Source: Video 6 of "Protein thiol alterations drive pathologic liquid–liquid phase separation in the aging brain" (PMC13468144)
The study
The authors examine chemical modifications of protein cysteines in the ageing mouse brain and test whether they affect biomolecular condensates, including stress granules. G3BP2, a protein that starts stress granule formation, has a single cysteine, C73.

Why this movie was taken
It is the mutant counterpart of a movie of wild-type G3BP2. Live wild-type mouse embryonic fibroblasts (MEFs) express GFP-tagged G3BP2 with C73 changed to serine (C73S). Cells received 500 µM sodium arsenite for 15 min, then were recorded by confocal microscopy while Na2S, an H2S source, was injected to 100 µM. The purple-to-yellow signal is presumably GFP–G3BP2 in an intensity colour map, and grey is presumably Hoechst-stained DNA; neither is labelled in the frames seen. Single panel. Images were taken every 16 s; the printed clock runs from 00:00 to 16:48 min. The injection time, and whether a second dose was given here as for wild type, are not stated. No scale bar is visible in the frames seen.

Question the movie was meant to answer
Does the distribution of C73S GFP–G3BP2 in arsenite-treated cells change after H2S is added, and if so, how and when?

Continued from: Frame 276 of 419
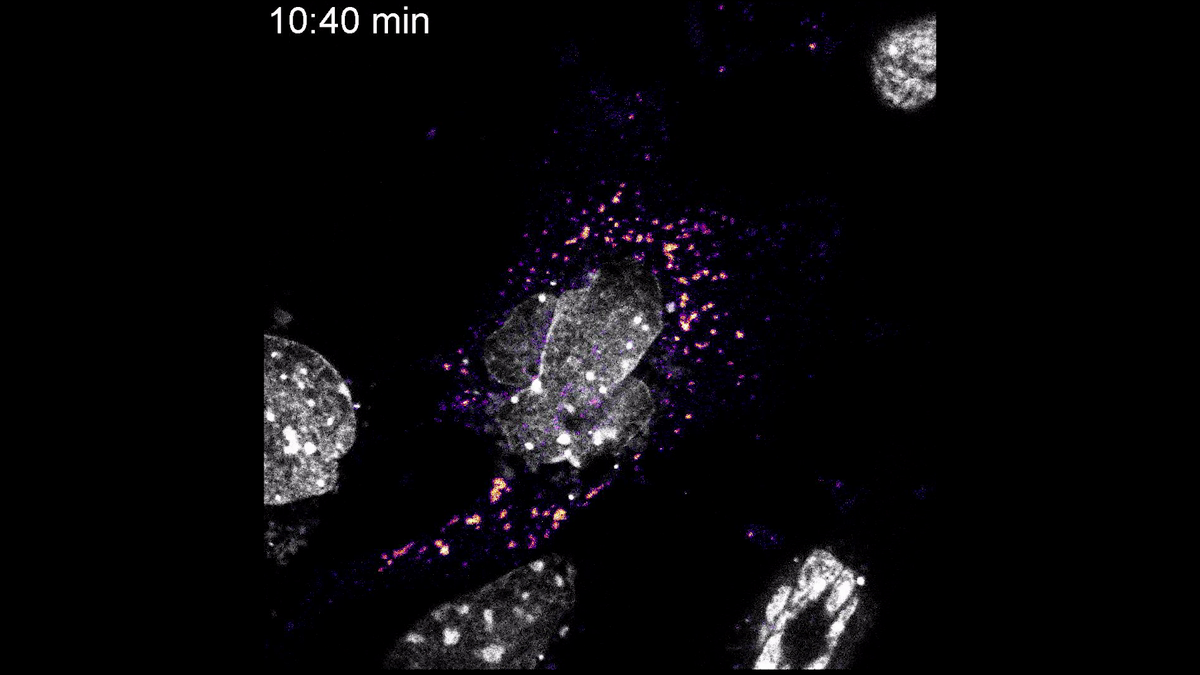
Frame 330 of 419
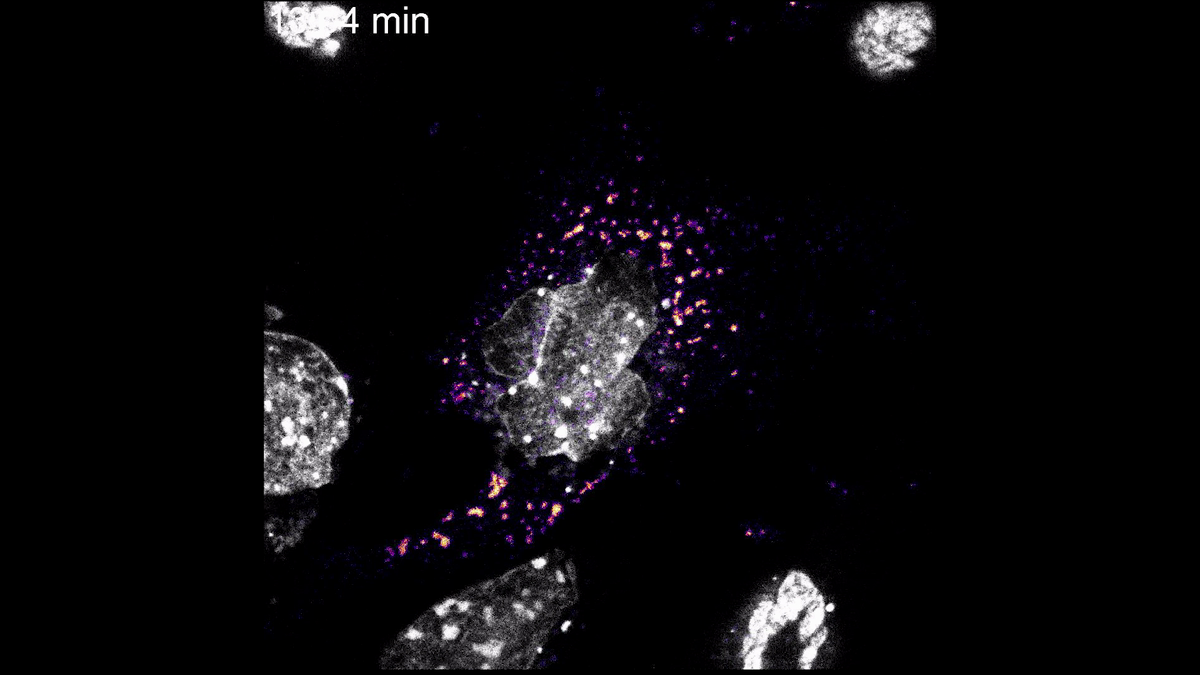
The fibroblast still keeps most of its G3BP2-C73S condensed, now at most about five and a half minutes after the second sulfide addition. The large assemblies at the base of the process and the row beside the nucleus stay bright while the cytosol gains no haze, so wholesale slow disassembly is losing ground as an explanation. The summed granule signal does slip by somewhat under a tenth, mostly at the faint end, while the brightest granules hold.

The clearest change is continued contraction. Granules at the broad end and in the process converge on the nucleus from opposite sides, and the weak GFP beyond both ends fades. A few outlying puncta dim with it; thinning or withdrawing cytoplasm, or bleaching, is the likelier cause, although local dissolution cannot be excluded there.

Neighbouring cells also move. The brightest nucleus and the upper neighbour's nucleus shift several times farther than the central one and continue to separate, and by 12:00 another nucleus has entered the field. The granule near the brightest nucleus barely moves as that nucleus slides past and stays bright, with a second spot beside it now clearer. This fits a shared loss of spreading or adhesion, probably arsenite stress, rather than a granule-specific response.

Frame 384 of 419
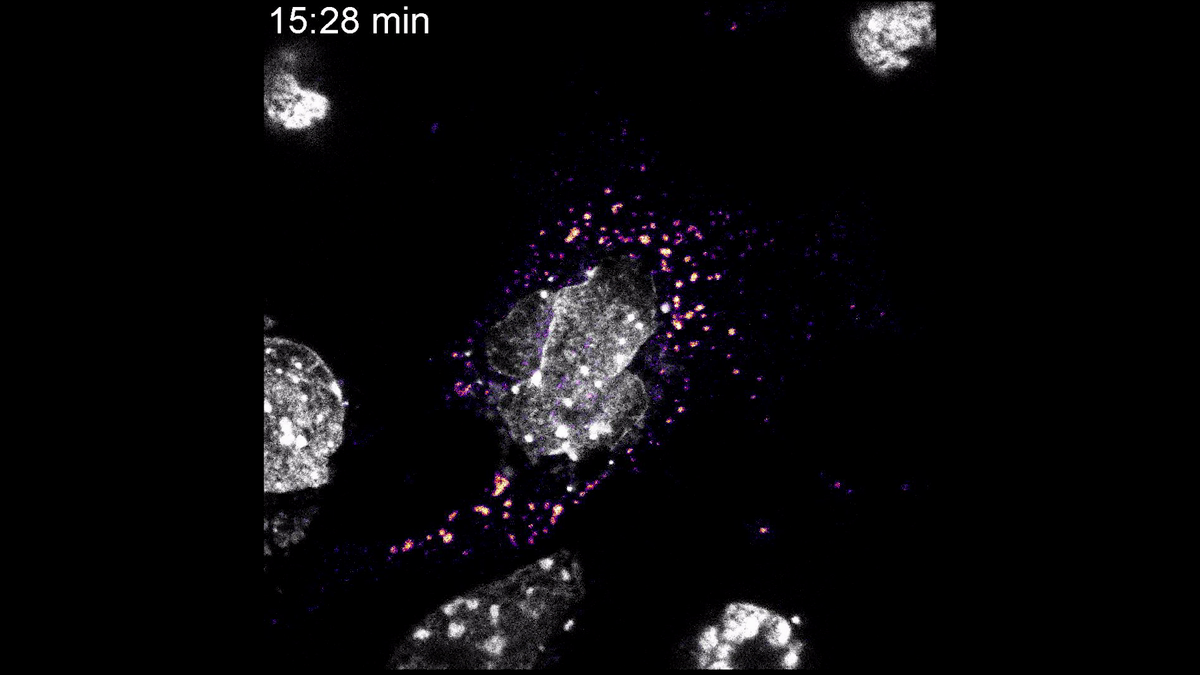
The fibroblast still keeps its main G3BP2-C73S granules, now at most about seven and a half minutes after the second sulfide addition, as long as the first dose was followed. The granules at the base of the process and beside the nucleus stay bright and can largely be matched, with no new GFP haze between them. A few near the nucleus look more compact, possibly from relaxation, but focus may contribute. The faint end of the population keeps thinning: summed granule signal drops by roughly another tenth while the brightest granules hold and chromatin does not dim. Bleaching, merging of neighbours or cytoplasm leaving the focal plane could each explain this, and slow loss of small granules cannot be excluded.

The loss is not uniform, because small puncta become distinct in thin outer cytoplasm beyond the broad end by 15:28. Recruitment or a local focus change could explain this.

The paired spots near the brightest nucleus end as one compact punctum, either fused or overlapping.

Inward granule drift is now slight, while two compact, bright nuclei travel far: the newly entered one advances by about its own width and the folded one starts leaving the field. The flatter nuclei barely move in this interval, so the travelling ones probably belong to weakly attached, rounded cells under arsenite stress.

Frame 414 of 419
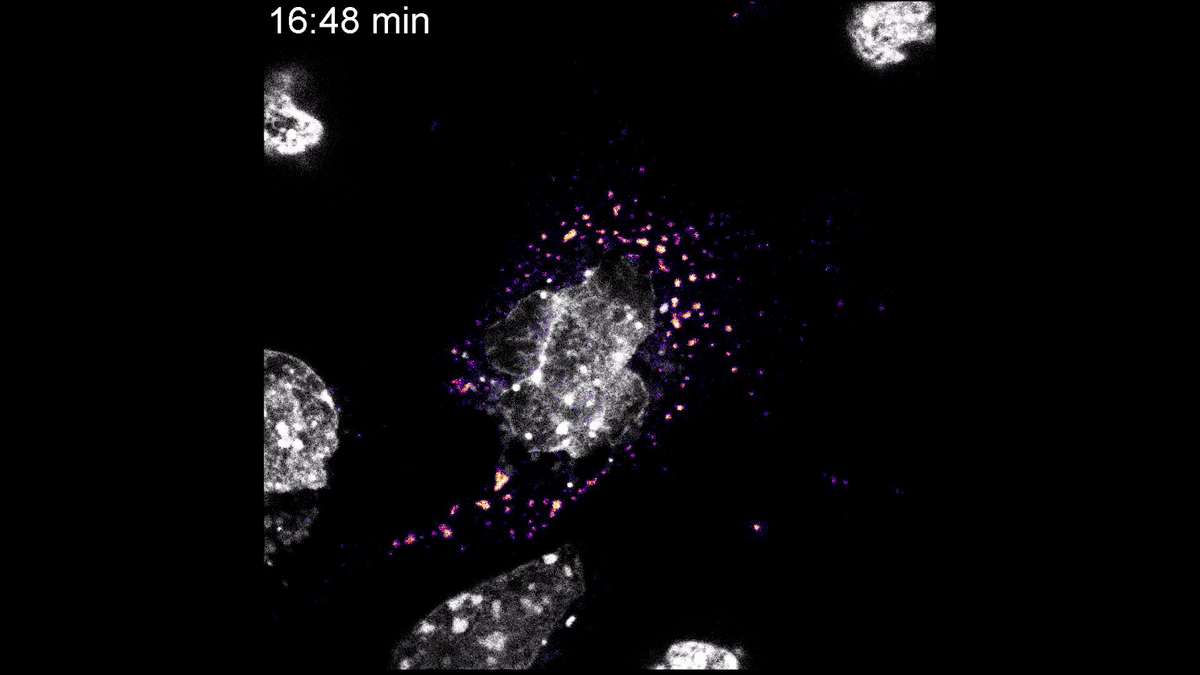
The fibroblast ends the recording with G3BP2-C73S still condensed, at most about nine minutes after the second sulfide addition. The assemblies at the base of the process and around the nucleus stay bright and can largely be matched, and the cytosol gains no haze. Process granules drift slightly nucleus-ward, so residual contraction continues. The isolated granule also survives as the bright, folded nucleus beside it slides mostly out of the field.

The population has nonetheless thinned. Since the second addition, detectable puncta and their summed signal have each fallen by nearly a third, mainly among faint granules, while the brightest hold. Released protein is not seen, and chromatin has not dimmed overall, so a gross focus loss is not the reason. Bleaching, merging and thin cytoplasm leaving the plane are likely; partial dissolution of small granules is not excluded. The faint outer puncta dim again, as does GFP in the nuclear crease, while the adjoining chromatin edge blurs, so a local change in cell height contributes. The nuclear section is also about a tenth smaller than at 08:16, in keeping with a contracting cell.

Overall, this cell shows no wholesale granule dissolution after two sulfide additions. If wild-type granules dissolve under matched conditions, that would support C73 as the sulfide-sensitive site, probably through persulfidation. This movie shows neither that modification nor whether exchange within granules changed, and it rests essentially on one cell.

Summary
Arsenite stalls translation in other cells, freeing mRNA that G3BP dimers crosslink into stress granules. At 00:00, one fibroblast already holds GFP–G3BP2-C73S in well over a hundred granules around its lobed nucleus and along a process. "+ H2S" cards follow 00:00 and 07:44, apparently marking two additions, and the field jolts at each.

GFP and chromatin dim together at 00:32 and recover by 00:48, a focus change rather than a response. By 07:44 the cytoplasm has carried granules nucleus-ward, but bright assemblies remain. After the second card they persist at 10:40 and at 16:48, and the cytosol never fills with dispersed GFP. Faint granules do thin out, mostly late, while the brightest hold; bleaching, merging and thinning cytoplasm are likely causes.

Meanwhile the cells remodel: thin extensions withdraw, the nucleus folds and shrinks in section, and neighbouring bright nuclei travel into and out of the field. Arsenite stress is a likely cause, though a sulfide contribution cannot be excluded. The main granules therefore endure while the cell around them contracts.

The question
The distribution of C73S does not visibly shift from granules to cytosol after either addition. It changes modestly: granules move inward with the retracting cytoplasm after both doses, some merge or compact, and detectable puncta fall by about a tenth from 00:48 to 07:44 and nearly a third from 08:16 to 16:48. The frames at 00:48 and 07:44 (first dose), and 10:40 and 16:48 (second), show persistence against 00:00.

In the companion wild-type movie, distinct granules largely fade by about three minutes after each card, then partly return; the mutant shows no such dip. However, wild-type chromatin dims at the same moments, so focus may exaggerate that difference.

The movie answers partly. It clearly argues against wholesale dissolution in this cell, but slow partial loss of small granules is not excluded. The pre-sulfide baseline is one time point, delivery is unverified, and essentially one cell is followed. Persulfidation and molecular exchange are not visible.

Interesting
First, some granules seem to consolidate: several bodies between nucleus and process at 00:48 abut by 07:44 and are one compact, angular body at 16:48. This could mean slow fusion of viscous granules, or crowding by contraction. Confidence is low to moderate, because overlap in depth is possible. Z-stacks, with photobleaching before and after sulfide, would test it.

Second, the expressing nucleus folds more deeply: a crease sharpens by 07:44, and by 16:48 the outline is more indented and its section about a sixth smaller. Retraction may be releasing spreading tension or pressing on the envelope. Chromatin signal rises meanwhile, but in other nuclei too, so dye uptake may contribute. Folding is fairly certain; its cause is not. Lamin and actin imaging, with myosin inhibition and arsenite-only controls, would help.

Third, late in the movie two compact, bright nuclei travel far while flatter ones barely move, although the flat nucleus beyond the process had shifted earlier. The travellers may belong to rounded, detaching or dying cells. The movement is clear; cell state is a guess. Membrane labels, annexin V and a viability dye, with and without sulfide, would distinguish these.

